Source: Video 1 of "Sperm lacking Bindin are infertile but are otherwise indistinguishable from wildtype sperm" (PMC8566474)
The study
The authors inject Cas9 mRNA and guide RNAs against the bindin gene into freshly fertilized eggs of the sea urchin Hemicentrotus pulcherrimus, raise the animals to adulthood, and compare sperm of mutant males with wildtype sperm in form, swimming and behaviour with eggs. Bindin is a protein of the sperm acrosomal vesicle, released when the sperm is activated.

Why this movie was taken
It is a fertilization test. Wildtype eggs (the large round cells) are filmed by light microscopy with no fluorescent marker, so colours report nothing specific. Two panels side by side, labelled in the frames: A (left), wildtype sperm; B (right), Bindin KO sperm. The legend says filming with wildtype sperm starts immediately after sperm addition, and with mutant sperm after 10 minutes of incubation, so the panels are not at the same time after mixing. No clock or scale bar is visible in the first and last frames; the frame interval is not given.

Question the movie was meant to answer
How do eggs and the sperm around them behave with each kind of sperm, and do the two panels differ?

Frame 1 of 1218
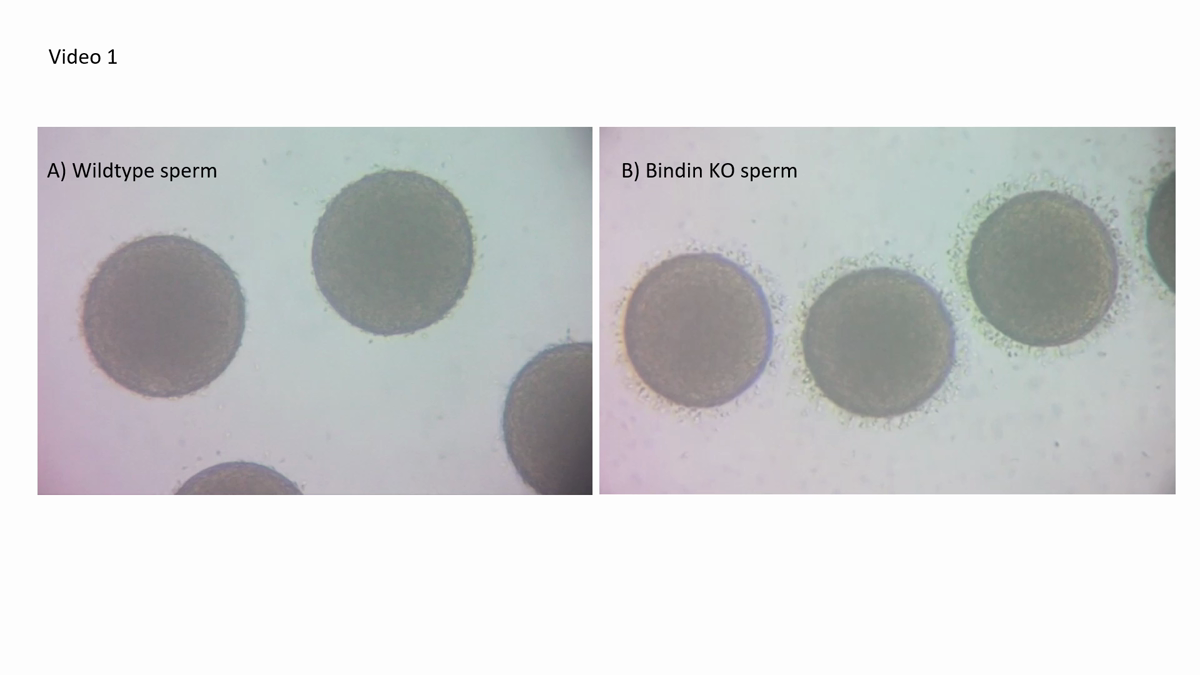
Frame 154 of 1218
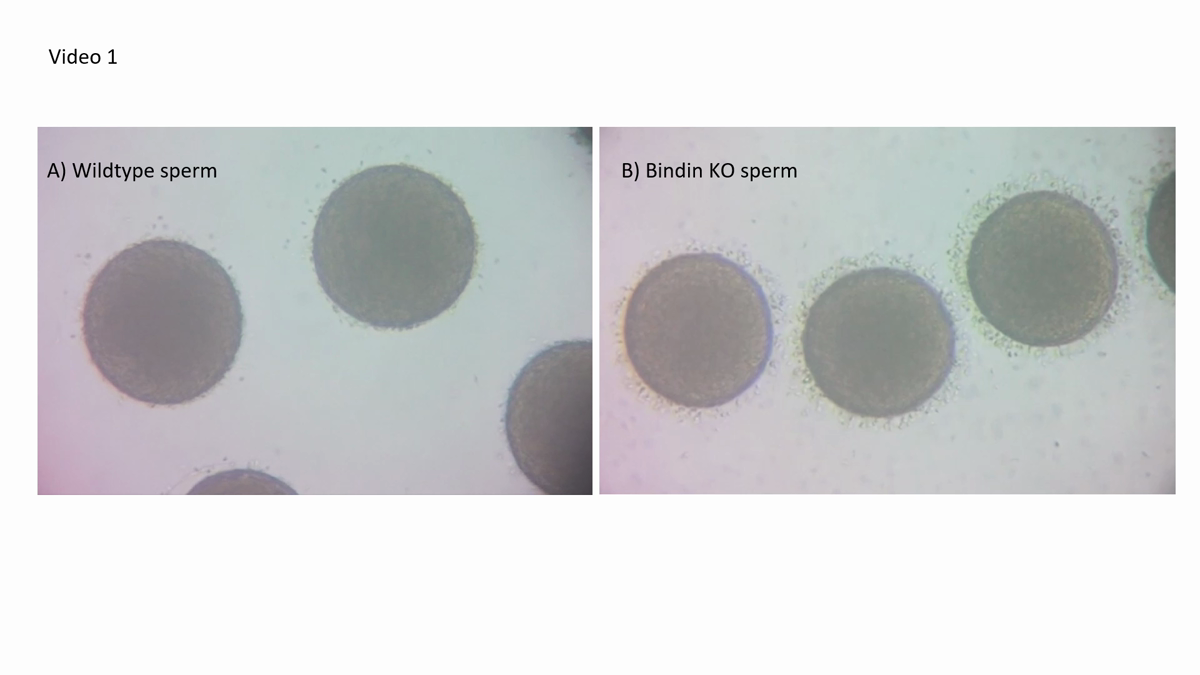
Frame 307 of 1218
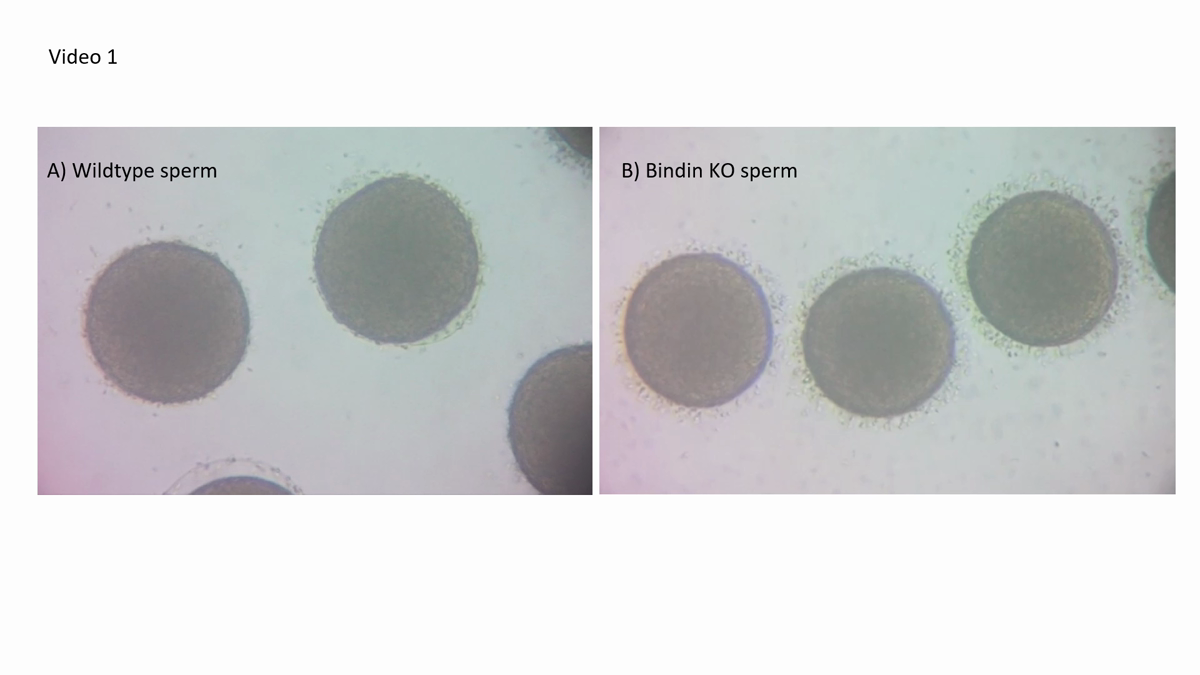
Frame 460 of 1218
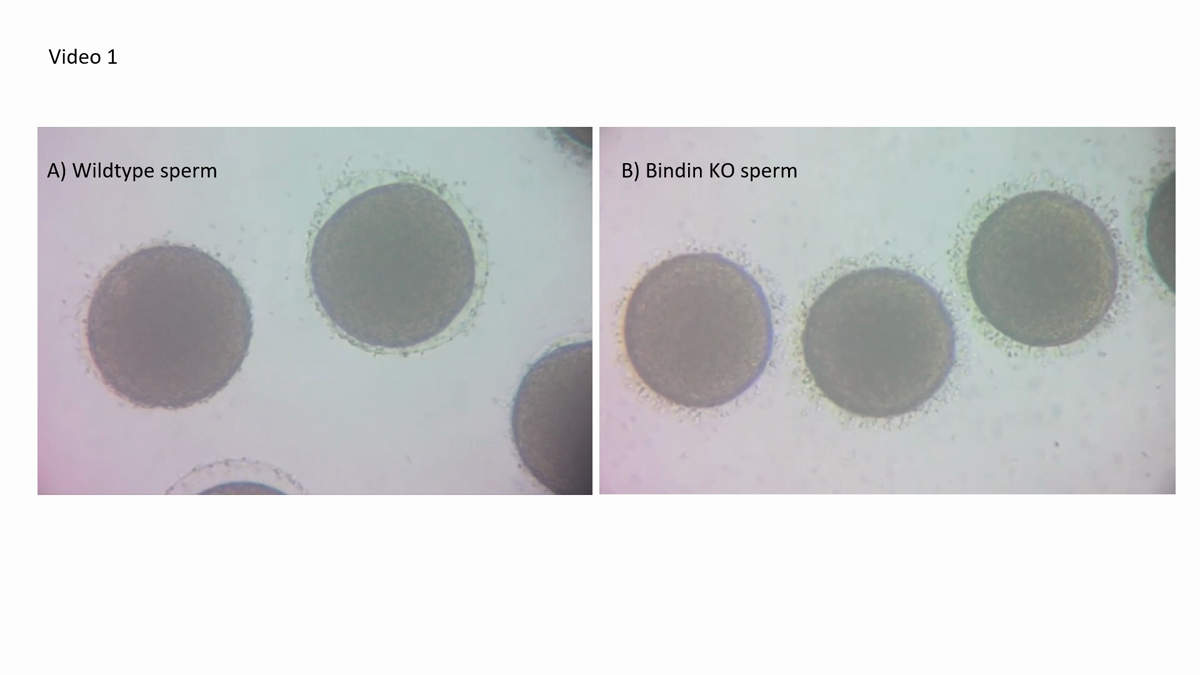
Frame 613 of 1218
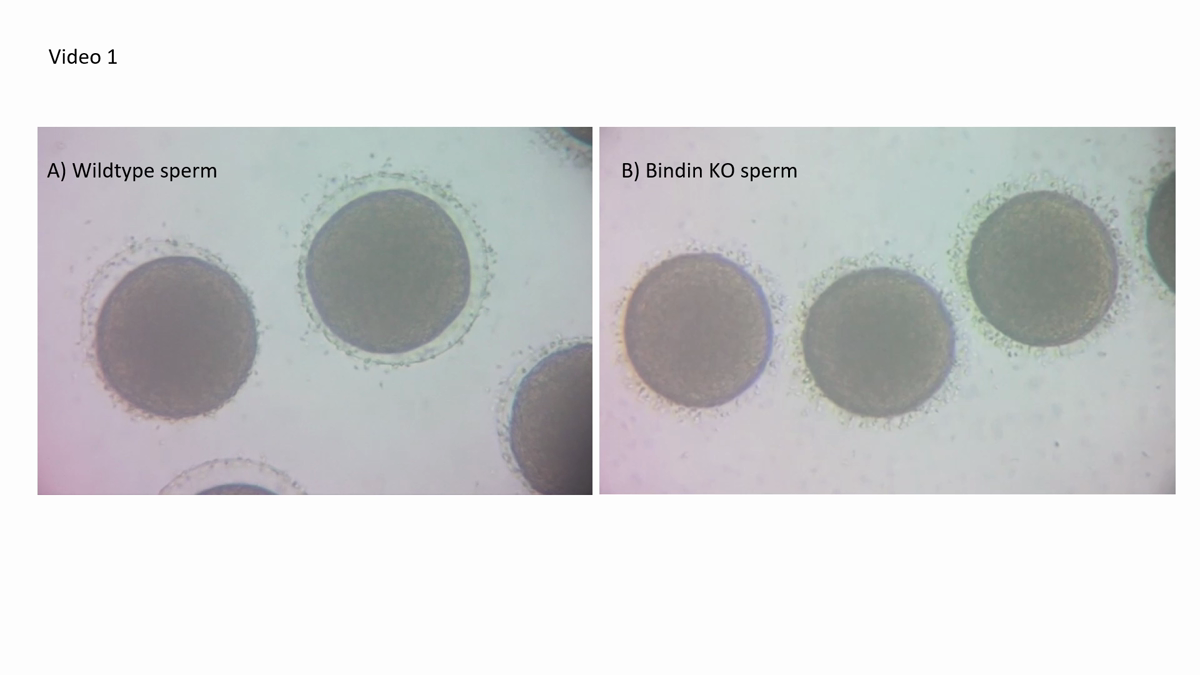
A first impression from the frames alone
A raised blister travels around the egg margin and the layer behind it looks tight again. Seen: the raised sector is at the lower left at 174, along the bottom at 209-244 and at the lower right at 278-307, about a fifth of the circumference, while its first position looks close-fitting. Earlier notes found rim sperm turning only about 10-20 degrees. Established: cortical granule release spreads around the egg, but the lifted layer is expected to stay up behind it. Inference: fluid or colloid may move as a pocket beneath a partly attached layer, with the elastic layer or egg cortex closing behind it. This would mean that early lifting can be redistributed before detachment is complete.

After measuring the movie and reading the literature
Shifting egg blister may reflect a turning egg
The first raised blister on one fertilizing sea urchin egg does change place along the outline and its old place looks nearly tight again, but the egg was moving at the time, so different parts of one growing blister may simply have turned into view; how far the egg turned could not be measured.

When a sea urchin egg is fertilized, cortical granules empty beneath the vitelline layer and lift it into the fertilization envelope. The first reader saw the first blister on one egg move along the outline, with a tight layer behind it.

In pixels this is largely right, for 1 of the 2 wildtype eggs fully in view. At the lower left the gap rose from 3.5 to 11.8 px by frame 175 and fell to 2.5 px by 280, while the widest lower gap moved to the lower right, a shift of 60-75 degrees. It did not slide smoothly: between frames 190 and 208 one arc faded as another appeared about 30 degrees away. The egg surface beneath was dented too. In-plane rotation was only 7-15 degrees, so the blister was not simply carried round. In the neighbouring egg two dents opened and closed in place. None of 3 eggs with Bindin-null sperm did this.

What this means is not settled. The test that would decide, net turning out of the focal plane, could not be run; rotation fits were poor before frame 250 and mostly gave small values. Indirect evidence favours turning. In both wildtype eggs the granular pattern inside the rim lost its identity within about 12 frames, already before anything lifted, and steadied only later, with the envelope; null-sperm eggs were steady. In 2 of 3 closing dents the refilled outline was jagged with sperm-sized bumps, as if unlifted surface had turned into profile. I infer a viewing effect at about 60%; that attached sperm drive the motion is untested.

Several results go against it. The third closing dent refilled smoothly with its sperm staying in place, as real recovery would look. In the upper egg a second lifted sector and one sperm near 230 degrees stayed put while the texture was unstable, which needs a turning axis near there. Texture loss can come from a few degrees of motion. Real local denting and recovery with uneven spread gets 22%, a migrating pocket 13%.

The source paper does not discuss the early lift; Figure 1D shows the same eggs after it. A local first lift with a dimple is described in Paracentrotus (PMC8700669). Only the apparent relocation, in one egg, and the closure, in two, are left as new, and they may be a viewing effect. Users of this movie should know that the right panel is a still until about frame 913.

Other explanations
1. Asymmetric spread of lifting, with the egg surface really denting and recovering locally. About 22%; may coexist with turning. For: the smooth closure in the left egg; later gaps grow at 0-60 and 210-360 deg while about 100-200 deg stays lowest to frame 520. Against: does not alone explain an 11.8 px gap falling to 2.5 px.
2. The reader's fluid pocket migrating beneath a partly attached layer. About 13%. For: net shift far exceeds in-plane rotation, so the reader's refutation by rim sperm moving with the blister is not met; dent and blister shift together. Against: hand-over rather than sliding; jagged outline in 2 of 3 closures; no sliding in the left egg. The reader's other test, optical sections, is unavailable.
3. In-plane rotation carrying the blister. Under 3%: -7 to -15 deg against -60 to -75.
4. Focus drift, splice or compression. Under 3%: no repeated frames in the left panel between about 4 and 840; two eggs in one field dent at different times.

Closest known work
Nearest: PMC8700669 (opened by passages), Paracentrotus lividus: by 25 s the vitelline layer lifts around the sperm fusion site and 'partially elevated nascent FE created a dimple-like surface'; detachment is wave-like, whole surface covered by 1 min. Same: local first lift with a dimple. Differs: shown there in fixed eggs by electron microscopy (a supplemental video is cited, not seen); no movement or closure in the passages read. Left as new: only the apparent relocation (1 egg) and closure (2 eggs), cause unsettled.
PMC7158055 (opened by passages): review, cortical reaction as a wave from the sperm site, rapid recovery of the ectoplasm after membrane separation, which bears on rival 1.
PMC8403831 (opened by passages): earlier bindin knockout paper, same group; no blister described in those passages, its movies not seen.
Others seen only as search openings. That attached sperm can spin eggs is general knowledge; search 29 found no paper to cite.

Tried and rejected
First circle fit used a wrong start and was discarded. Integer texture flow and rigid-rotation fits had large residuals before frame 250 and are used only for in-plane bounds. KO tracking in a check used a still panel and a wrong start; discarded and redone on live frames. In-plane rotation, splice and focus drift rejected.

